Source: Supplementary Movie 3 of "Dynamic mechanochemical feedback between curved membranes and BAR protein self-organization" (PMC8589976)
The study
The authors use a cell-free system, a synthetic supported lipid bilayer on a stretchable silicone (PDMS) membrane, to study how the BAR protein Amphiphysin interacts with curved membrane structures. The bilayer is stretched by about 5-8% and slowly released; the lateral compression expels excess lipid as protrusions, either elongated (tubes) or rounded (buds).

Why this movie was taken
It is the control in which no protein is injected after the release. The bilayer is DOPC:DOPS:DOPA 3:2:1 with 0.5% of a rhodamine-labelled lipid; the grey signal is this lipid, so brighter means more labelled membrane. Fluid bilayer lies inside the hexagon, made with a microscopy grid as mask; outside is a lipid monolayer. Spinning disk confocal, single channel, focused by hand slightly above the bilayer plane. The inset at lower left magnifies the green square. Printed clock 0 to 1495 s, 300 frames, so about 5 s apart; how long after release 0 s falls is not stated. Scale bar 5 µm.

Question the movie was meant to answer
Without added protein, do the shape, number and position of the protrusions change over time, and if so how?

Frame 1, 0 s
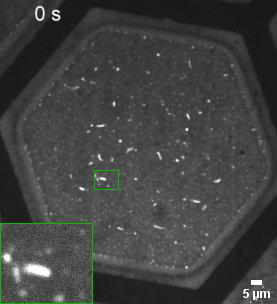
The system is a fluid bilayer of anionic phospholipids held by adhesion to silicone, with no cell and no protein. A bilayer tolerates only a few percent of area strain, so when the stretched support relaxes beneath it, the excess lipid must leave the plane. It bulges into tubes or buds, the shape depending on membrane tension, adhesion, bending stiffness and the water available to fill the protrusion. In cells, similar folds can form when a stretched cell relaxes, and BAR proteins such as Amphiphysin can bind and reshape curved, negatively charged membrane. This control asks what the lipid does alone.

At 0 s the bilayer has already expelled its excess. Rod-like tubes, mostly about 2-5 µm long and some slightly bent, coexist with many more round spots, which are buds or possibly tubes seen end-on. They outshine the flat bilayer because more labelled membrane is stacked there. The tubes are visible along their length in one focal plane, so they probably lie nearly flat along the bilayer. They point in various directions, and small spots also line the bilayer-monolayer border. The inset shows one stout tube beside a fainter one and several spots. Tube calibre is blurred by optical resolution, and one frame cannot show whether protrusions remain connected to the bilayer.

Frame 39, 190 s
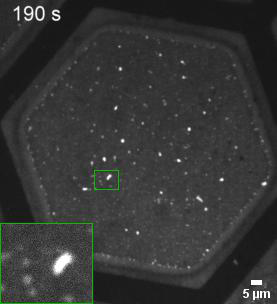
Lipid alone is already losing its long tubes, and the clearest cause is that whole tubes break away. Clearly elongated bright bodies fall from about eleven at 0 s to between none and four per frame after 75 s. One rod, loose by 30 s, drifts across the left border by 60 s and is still rod-shaped beyond the hexagon at 85-110 s. Another turns about one site until 60 s, then moves off and lies nearly 20 µm away by 80 s. A third, bent and over 4 µm long, has gone from its site by 20 s. Their necks have probably severed, so the lipid leaves as closed tubes; swelling into buds would not carry them across the bilayer.

Other tubes stay tethered. The inset tube swings through many directions without leaving its site, from nearly round at 35 s to almost 5 µm long at 175 s, so its apparent rounding is tilt, probably thermal jostling about a flexible neck. A tube near the right-hand border alternates in the same way. This corrects my idea that tubes lie settled along the bilayer. The bright body at that border at 190 s came in from outside the hexagon from 165 s, so it too is loose membrane. Slow rounding would lower bending energy, but tilt still hides it. Overall signal dims, then partly recovers, probably with focus, so lost faint spots cannot be counted as retraction.

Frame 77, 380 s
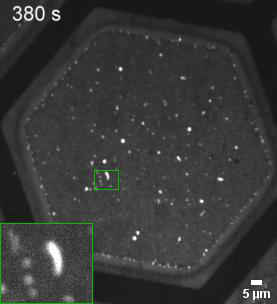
The surviving tubes are flexing and pivoting more than they are remodelling. The inset tube swings widely while its lower end stays at one point, so that end is very probably its neck to the bilayer and the rest is free in the water. It looks almost round at 260, 300 and 335 s, yet reaches nearly 5 µm at 265 and 345 s and is long and curved at 380 s, so it tilted out of the focal plane rather than retracted. Its bending suggests a soft membrane under thermal buffeting.

Other protrusions also switch form: one compact structure toward the right-hand border now reads as a short rod, while a nearby rod reads as a spot. Several bright, round structures stay round and in place, as expected of stable buds.

The loose body at the right-hand border does not simply vanish. It moves inward over the bilayer, about 16 µm between 180 and 215 s, and is still wandering there at 245 s, keeping a short rod or oval shape. That distance is large for diffusion alone, so slow flow in the water may help carry it. Among the anchored tubes there is little clear net shape change.

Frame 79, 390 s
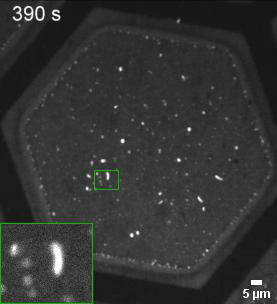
The tubes are reorienting faster than the roughly 5 s frame interval, with no sign that they are being remodelled. The inset tube collapses to one bright spot near its tethered lower end at 385 s, then lies out again at nearly its former length and bend by 390 s. The simplest reading is that it swung upright, so its membrane was viewed end-on, and tipped back; retraction and regrowth to the same length is much less likely.

Its neighbour just above goes from round to elongated to compact, and a bright spot toward the right-hand border opens into a bent, then straighter rod, while another short rod becomes a spot. I was therefore too quick to read round, stationary structures as stable buds: some are tubes seen end-on.

A spot at the upper border moves several micrometres out over the monolayer, probably as a detached vesicle diffusing in the water. Many other bright spots hold their positions, consistent with anchoring to the bilayer.

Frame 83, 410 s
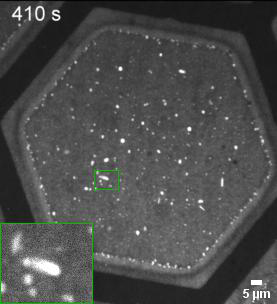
The protrusions are still pivoting about fixed attachments, and a brief focus shift now shows where they attach. From 395 to 405 s the flat bilayer and border brighten together, then dim, so focus probably passed closer to the bilayer; this is not lipid being taken back into the sheet and released.

At that level, around 400 s, the inset tube appears as a blob near its fixed lower end, most likely its base with the rest tilted up out of focus. It then lengthens again, and by 410 s its free part has swung to the opposite side from its 395 s tilt. This strengthens the tether reading and fits thermal motion. The rod toward the right-hand border also turns, while a spot near the upper border reads as a short rod.

Many faint spots sharpen in place near the bilayer, so they are probably low buds or short tubes that earlier focus underrepresented. I see no clear net gain, loss or rounding of protrusions.

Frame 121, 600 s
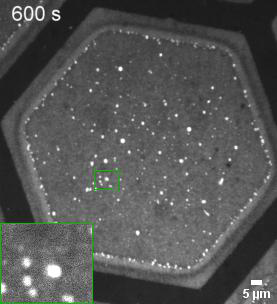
The inset tube is still a full-length tube swinging on its tether. It collapses to a spot at its fixed end by 440 s and lies out again at 475 and 505 s; later it is nearly round at 525, 555 and 570 s, but curved and over 4 µm long at 575 s and almost 5 µm at 585 s, before looking nearly round at 600 s. These reversals within one or two frames are tilts, so its membrane has not yet rounded.

Other protrusions are changing. A tube near the centre that was about 4 µm long at the start no longer lies out after about 450 s, which suggests that it has rounded into a bud. The rod toward the right-hand border has become stouter, while a thin rod below it remains long, so any rounding is not synchronous. Anchored round bodies are also larger than at 0 s when compared at similar bilayer brightness: three grew from about 1.2-1.8 to 2.2-2.6 µm, while faint specks became roughly half as numerous. Lipid may be passing through the bilayer into buds, although focus and bleaching make this uncertain.

The short rod near the upper border stays on its site to 410 s, lies about 6 µm away at 415 s and is gone by 420 s, so its neck most likely severed. Most bright spots hold their positions.

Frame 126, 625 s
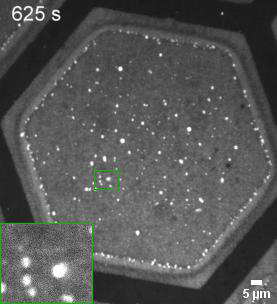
The tethered tubes are still tipping and swinging, and the inset tube may be starting to shorten. Nearly round at 600-605 s, it elongates by 610 s, lies out as a stout rod about 2.7 µm long at 615 s, then reads as a sideways oval and is almost round again at 625 s, all near the same anchor. It is therefore still elongated, but nothing in these 25 s approaches its nearly 5 µm at 585 s. So brief a span cannot separate true shortening from tilt.

The stout rod toward the right-hand border likewise turns, becomes spot-like at 615-620 s, then a short oval. The thin rod below it points a new way almost every frame, while the bright spot just above it opens into a short rod by 625 s. These reversible, uncoordinated changes fit thermal rotation about flexible necks.

A bright spot drifting outside the hexagon near the upper border is probably a detached vesicle. Most protrusions keep their sites, with no clear net change in number.

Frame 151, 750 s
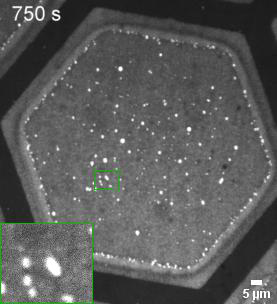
The inset tube is still swinging on its tether, but it no longer reaches its former length, so shortening is now likely. It lies out repeatedly, at 640-645, 685-695, 725 and 750 s, yet never exceeds about 3.6 µm in these two minutes, compared with nearly 5 µm at 585 s. A slight bend shows at 640 s; later views are straight and stout. Membrane that shortens and swells with water loses bending energy and flexes less, although tilt could still hide some length.

Near the right-hand border, one protrusion turns and opens into a clear rod, while the stout one below it lies out less and less and reads as a spot by 750 s, so it too is probably rounding.

The thin rod beneath them has left its site by 630 s. A flexible rod of similar length appears beside the site at 635 s, bends and turns as it drifts several micrometres to a bright body nearer the centre by 655 s, stays beside it through 685 s and is gone by 690 s. This is most simply the same tube, severed at its neck and intact in the water, so reabsorption is unlikely. A bright spot at the left border at 625 s is absent by 630 s, and a similar one lies outside the hexagon at 640-645 s, probably a free vesicle. Most other bright protrusions keep their positions.

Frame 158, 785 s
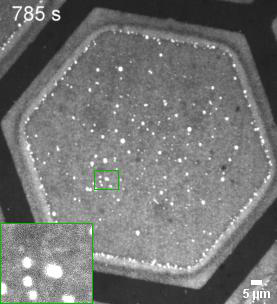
The tethered tubes keep swinging, and the inset tube is no shorter than at 750 s, though still well below its earlier length. It reads as round or nearly so from 755 to 775 s, lies out at 780 s as a straight rod about 3 µm long, then is foreshortened to a sideways oval by 785 s at the same anchor. A length matching the 750 s view shows no further shortening over this half minute, although slower change remains possible. The rod near the right-hand border turns through several directions, still clearly elongated at 775 s, then becomes spot-like by 785 s. Such quick, independent reversals fit Brownian tilting about flexible necks, without remodelling.

The thin, faint streak below the centre at 785 s lies at a site where a slender tube has already pivoted, for instance at 500 and 640-670 s, and where only a spot showed at 760-780 s. It is therefore probably an anchored tube tipping into the focal plane rather than a new one. The bilayer also brightens at 755 and 785 s, probably because focus passes closer to it. Most bright protrusions hold their sites, with no clear net change in number.

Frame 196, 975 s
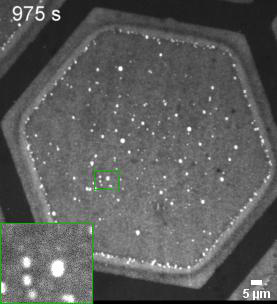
The protrusions are now changing in number as well as orientation, because anchored bodies are breaking free. The bright, rounded body just above the inset holds its site to 845 s, lies about 5 µm away at 850 s and is gone by 855 s. A second, near the centre, stays put to 860 s, then drifts off and is about 12 µm away by 880 s, after which its site stays empty. A smaller spot in the upper right also leaves its place at 825-840 s. Their necks have probably broken, freeing closed vesicles; gradual reabsorption would not displace them. The distances are on the long side for diffusion of micrometre-sized vesicles, so slow flow may help.

The inset tube still turns about its anchor, but its longest views keep shrinking: about 3 µm at 790 s, 2.8 µm at 845 s and 2.6-2.7 µm at 890 and 935 s, while its width grows to about 1.7 µm. Most frames show it nearly round. Steady loss of length with gain in width across so many orientations favours shortening and swelling toward a bud over tilt.

The protrusion near the right-hand border still turns, elongated at 815 and 910 s but round at 975 s. Most other bright protrusions stay anchored; the variation in bilayer brightness probably reflects focus.

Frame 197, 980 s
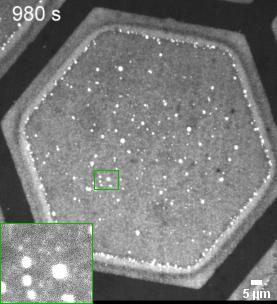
The protrusions keep their number and sites over these 5 s, and the bilayer's brightening along with the border probably means that focus has dropped closer to the membrane, not that lipid has been added. Faint spots around the inset tube sharpen in place at this level, as low buds or short tube bases would, so they are not new growth.

The inset structure itself goes from a short upright oval to nearly round, about 1.8 µm across, and shifts by only a fraction of a micrometre. That is small enough for tethered wobble plus the focus change. Its round outline fits a swelling bud, but a stout tube standing on its base would look the same, so the shape question stays open.

Short rods in the upper part of the bilayer become rounder, while a protrusion toward the right-hand border looks slightly elongated, consistent with continued independent thermal tilting. I see no further detachment.

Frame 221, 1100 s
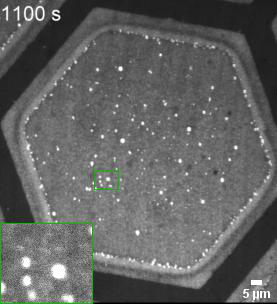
Rounding now explains the inset structure better than tilting. It stays anchored and is nearly round, about 1.8 µm across, or a short oval in every 5 s frame; its longest view, about 2.6 µm at 990 s, is brief, and after 1000 s it does not exceed about 2.3 µm. It last approached 3 µm around 790-845 s, whereas before 600 s its round spells usually ended within a few frames. The tube has probably shortened and swollen toward a bud, exchanging costly tube curvature for a lower-curvature shape as water entered. In a model that also describes synthetic bilayers, tubes store membrane area best and necked spheres store area together with volume (PMC4490354), which fits this direction of change.

The stout body near the right-hand border has also stopped lying out, so this is not peculiar to the inset. The other bright protrusions keep their sites and mostly stay compact, shifting by only a fraction of a micrometre, as tethered bodies would. Small ones toward the upper right still switch between short rods and spots, so not all have rounded. I see no clear detachment. The dark patches shift together relative to the protrusions, so they are probably optical shadows rather than holes in the bilayer.

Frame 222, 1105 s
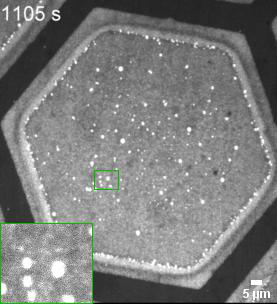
The anchored protrusions hold their number and sites over these 5 s. The flat bilayer and its border brighten together, so focus has probably dropped closer to the membrane, and this is not a gain of lipid.

The inset structure goes from round to a slightly upright oval, about 1.7 by 2 µm, shifting only a fraction of a micrometre. It does not lie out as a rod, which is consistent with a rounded, tethered bud. A wobble this small neither settles nor overturns the budding reading, since a short tube seen nearly end-on could look similar.

The clearest change is in the upper right part of the bilayer: a dim, slightly elongated spot is replaced by a brighter, compact one about 2 µm away. A slender tube swinging on its neck could produce this within one frame, as could a loose vesicle drifting through focus. A short rod nearby also becomes more compact, so thermal tilting probably continues among the smaller protrusions while the larger ones stay rounded.

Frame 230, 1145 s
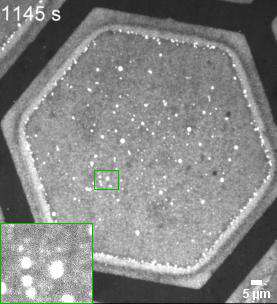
The larger protrusions are staying rounded while slender ones still swing, so the lipid now behaves as a mixed population. The inset structure remains anchored and is round or slightly oval, about 1.7 by 2 µm, in nearly every frame. It has now gone almost six minutes without clearly lying out, which strengthens the budding reading, although the shape still fluctuates slightly as expected of a soft, tethered membrane.

One compact protrusion to the right of the centre leaves its site between 1115 and 1120 s after holding it for many minutes. A blurred spot lies a few micrometres away at 1120-1125 s and a compact one nearby at 1135 s, so its neck probably broke and it drifted off as a vesicle.

In the upper right part of the bilayer, by contrast, one small protrusion extends as a thin rod from about 1110 to 1125 s and points a different way by 1145 s, so it is still a tube pivoting on its neck. A compact oval in the upper left also turns between views, and a spot near the centre opens into a short rod. The bright spot that appeared at 1105 s is already gone at 1110 s, so it was probably loose membrane crossing the focal plane.

Most other protrusions keep their sites. Brightening of the bilayer and border at 1140 s probably reflects focus, not added lipid.

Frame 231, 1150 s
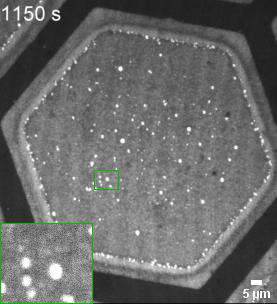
The protrusions keep their number and sites over these 5 s, and only the slender ones visibly reorient. The thin rod in the upper right part of the bilayer collapses to a compact spot near its lower end, and the short rod near the centre also becomes compact. Both are most simply tubes swinging upright on their necks, since retraction would have to happen in two places within one frame. The inset structure stays a slightly upright oval, about 1.7 by 2 µm, and shifts by only a fraction of a micrometre, which is consistent with a tethered, rounded bud but adds little new evidence.

The flat bilayer and border dim together, probably because focus has risen, so lipid is not being lost. The larger bodies stay bright and the border's small protrusions stand out individually, as expected if they project above the membrane. The faint streak in the upper right becomes harder to see but a trace remains at its place, so it cannot be counted as a lost protrusion.

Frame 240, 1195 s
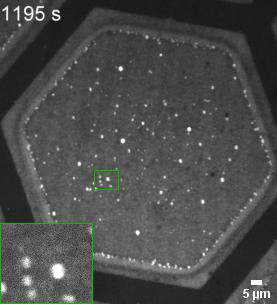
One of the large rounded protrusions, just above and beside the inset region, has now broken away from its site. It holds its place through 1180 s, sits over 2 µm off at 1185 s, about 4.6 µm off by 1190 s and about 6 µm off by 1195 s, while its neighbours stay put. Its neck has probably severed, freeing a closed vesicle that moves in the water just above the bilayer; the distance is at the upper end of what diffusion would give a micrometre-sized vesicle, so slow flow may contribute. A long, unresolved tether is possible, but tilting of so compact a body could not carry it that far. Small, dim spots remain at the vacated site, perhaps low buds that the large body had hidden. Together with the earlier departures from this neighbourhood and elsewhere, this suggests that lipid alone keeps shedding protrusions, one at a time.

The slender tube in the upper right lies out again as a thin rod at 1180 s and as a fainter streak at 1195 s, supporting swinging rather than retraction at 1150 s. The inset structure stays round to slightly oval and anchored, still consistent with a bud. The gradual dimming of the bilayer and small spots probably reflects focus and bleaching.

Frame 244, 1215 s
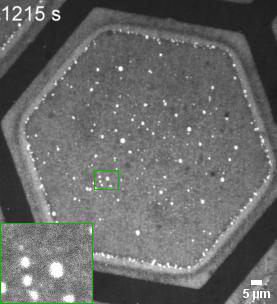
The rounded body that broke from its site near the inset by 1185 s is already gone from view at 1200 s and has not returned by 1215 s, which strengthens the reading that it is a free vesicle. The bilayer and border brighten over the same frames, peaking at 1210 s, so focus probably dropped toward the membrane. A vesicle floating higher in the water could leave the focal plane while the anchored bodies around it remain visible, as they do. Reabsorption within 5 s is less likely for so large a body.

The slender tube in the upper right still pivots about its neck: its thin streak turns by roughly a right angle by 1200 s, turns back by 1205-1210 s and turns again by 1215 s, all near one site. An oval protrusion near the centre becomes compact, probably by tilting. The inset structure stays anchored and round to slightly oval, about 1.7 by 2 µm, consistent with a bud. I see no further detachment.

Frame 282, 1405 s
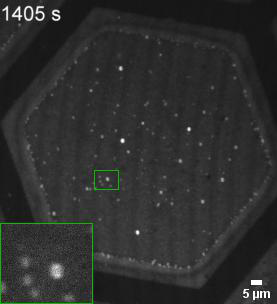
The large, rounded protrusions have settled into a stable, tethered state, while a slender tube is lost. Over about three minutes all the prominent rounded bodies, including the inset structure, keep their sites, and none breaks away. The inset body stays round to slightly oval, no longer than about 2 µm, in every 5 s frame, and it has not clearly lain out as a rod for ten minutes. That further supports a bud, the lower-curvature shape a short tube can relax into when water enters.

The slender tube in the upper right pivots on its site to 1305 s, then breaks away. At 1310 s it lies as a rod about 3 µm off its usual place, at 1315 s a bright spot lies farther along the same line, and neither the tube nor the spot is there afterwards. Its neck has probably severed; neighbouring spots remain visible, so focus does not explain the loss. A thin streak below the centre at 1280 s reads as a compact oval nearby by 1405 s, probably the same anchored tube turning.

Bilayer, border and small spots dim together from about 1280 s without recovering, while the large bodies stand out. Rising focus plus bleaching explains this better than lipid loss, so vanished faint spots cannot be counted as reabsorbed.

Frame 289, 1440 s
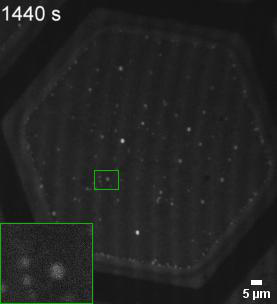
The large protrusions remain rounded and tethered while a slender tube keeps swinging, so the mixed population persists. The inset body stays at its anchor, round to slightly oval and about 1.7-2 µm across in every view, so it gives no sign of reverting to a tube. In contrast, the small oval below and right of centre lies out as a thin rod, roughly 3 µm long, at 1410-1415 s. It points along a different diagonal by 1435 s and is foreshortened again by 1440 s. This confirms that it is still a tube pivoting on its neck.

A spot just inside the upper border is bright only at 1415 s, probably a loose vesicle crossing focus, though a tilting tube is possible.

From 1420 s the bilayer, monolayer and even the large bodies dim while keeping their sites. Focus drift plus bleaching explains this shared loss better than shrinkage or lipid leaving, so the faintest spots cannot be counted as reabsorbed.

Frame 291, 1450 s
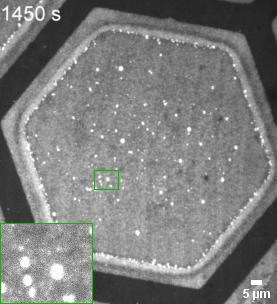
The protrusions outlasted the dimming I described at 1440 s, so the membrane has kept its anchored buds and low tubes. Within 5 s the bilayer, its border and the monolayer brighten together, and dozens of faint spots return at their former sites. Lipid could not regrow so many structures in the same places that fast, so focus has dropped back to the membrane. This nearly full recovery also means bleaching contributed less to the recent dimming than I suggested.

The inset body remains anchored and slightly oval, about 1.7 by 2 µm, and its small neighbours reappear around it, as expected of low buds or tube bases. A small protrusion below the bright body near the centre goes from compact to a short rod by 1450 s, probably by tilting. The slender tube below and right of centre is only a faint curve at 1445 s and is not discernible at 1450 s; it may extend above the new focal plane, so I cannot count it as lost. No prominent body has detached.

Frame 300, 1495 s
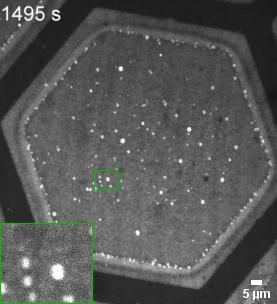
The protrusions end the movie as anchored, mostly compact bodies with a few still pivoting, so lipid alone has produced slow relaxation without coordinated remodelling. The inset body stays at its site and becomes a slightly upright oval, about 1.6 by 1.9 µm, as a soft, tethered bud could. The slender tube below and right of the centre, which I could not see at 1450 s, lies out as a thin streak again at 1475 s and then turns, so it was not lost. A compact spot near the centre opens into a short rod while an elongated one close by becomes compact, and a protrusion in the upper left changes outline back and forth, all consistent with thermal tilting on flexible necks. A spot near the border at the upper left is bright only at 1495 s, probably a loose vesicle entering focus. The bilayer dims gradually but small spots persist in place, so bleaching or slight defocus is likelier than lipid loss.

Over the whole movie, long tubes become rare in two ways: several break away, mostly in the first 100 s, and several that stay anchored shorten and round over minutes. Most protrusions bright at 600 s are still at their sites, while detachments continue singly. Focus changes prevent an exact total count.

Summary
The excess lipid left by compressing the support is stored in protrusions tethered to the fluid bilayer. Their shape reflects membrane bending energy, tension, adhesion and enclosed water. At 0 s, tubes about 2-5 µm long coexist with round spots. Within about 100 s several long tubes leave their sites and drift off as intact rods, most simply because their necks sever. The tubes that stay pivot about fixed anchors, so any single round view may be tilt. Over minutes, however, they round. The inset tube still reaches nearly 5 µm at 585 s, at most about 3.6 µm at 630-750 s, about 3 µm at 780-790 s and 2.6 µm at 990 s; it widens from about 1.4 to 1.7 µm as it shortens, and from about 1000 s it is a round or slightly oval body of about 1.7-2 µm. It has most likely become a bud, which lowers its curvature. Two stout rods near the right-hand border round too, one by about 750 s and the other by about 1000 s. Slender tubes swing late, and one below the centre persists to the end. Detachment continues one protrusion at a time: 415, about 630, 850, 865, 1120, 1185 and 1310 s. Whole-field brightness changes come mainly from focus and some bleaching.

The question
Yes: without protein the protrusions change, and the net trend in shape is from tubes to buds. It is slow and unsynchronised, with individual tubes rounding at times from about 450 to 1000 s. Tilting alone would not make the longest view of a tube fall steadily while its width grows. Position is stable apart from pivoting: of about 60 bright protrusions at 600 s, some 54 still have a bright body at their sites at 1495 s. Number falls, quickly among long tubes at first (about eleven clearly elongated bodies at 0 s, between none and four per frame after 75 s, some of that fall being tilt) and then by occasional departures. Total number is unresolved, because faint spots come and go with focus (1440-1450 s).

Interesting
First, anchored round bodies grow. At similar bilayer brightness, three went from about 1.2-1.8 µm at 0-10 s to 2.2-2.6 µm at 440-580 s, while faint specks became roughly half as numerous. Lipid may flow through the bilayer from small or costly protrusions into buds, a form of coarsening. In cells, existing invaginations likewise act as seeds for excess membrane (PMC4490354). Confidence is moderate for growth, since focus, bleaching and saturation also alter apparent size, and low for the lipid source. Repeated z-stacks with integrated intensity, plus photobleaching of single protrusions, would test it.

Second, bead-like protrusions line the bilayer-monolayer border, and they are brighter at 440-580 s than at 0-55 s even at similar bilayer brightness; one bead grew from about 1.0 to 1.8 µm. The edge may favour nucleation or block lipid escape. In cells, slow release of stretch leaves membrane accumulations at the cell edge (PMC4490354), but that edge differs from this one. I am confident that the beads are there, and less so that they grew. Fixed-focus imaging with different mask shapes would help.

Third, both tubes and rounded bodies detach without a scission protein. Rods drifting across the border or travelling many micrometres make a long hidden tether unlikely for them. A narrow neck might break spontaneously, perhaps helped by pivoting or slow flow. Confidence is high for detachment and low for the mechanism. Fast volumetric tracking, with photobleaching to test lipid continuity before and after departure, would help.

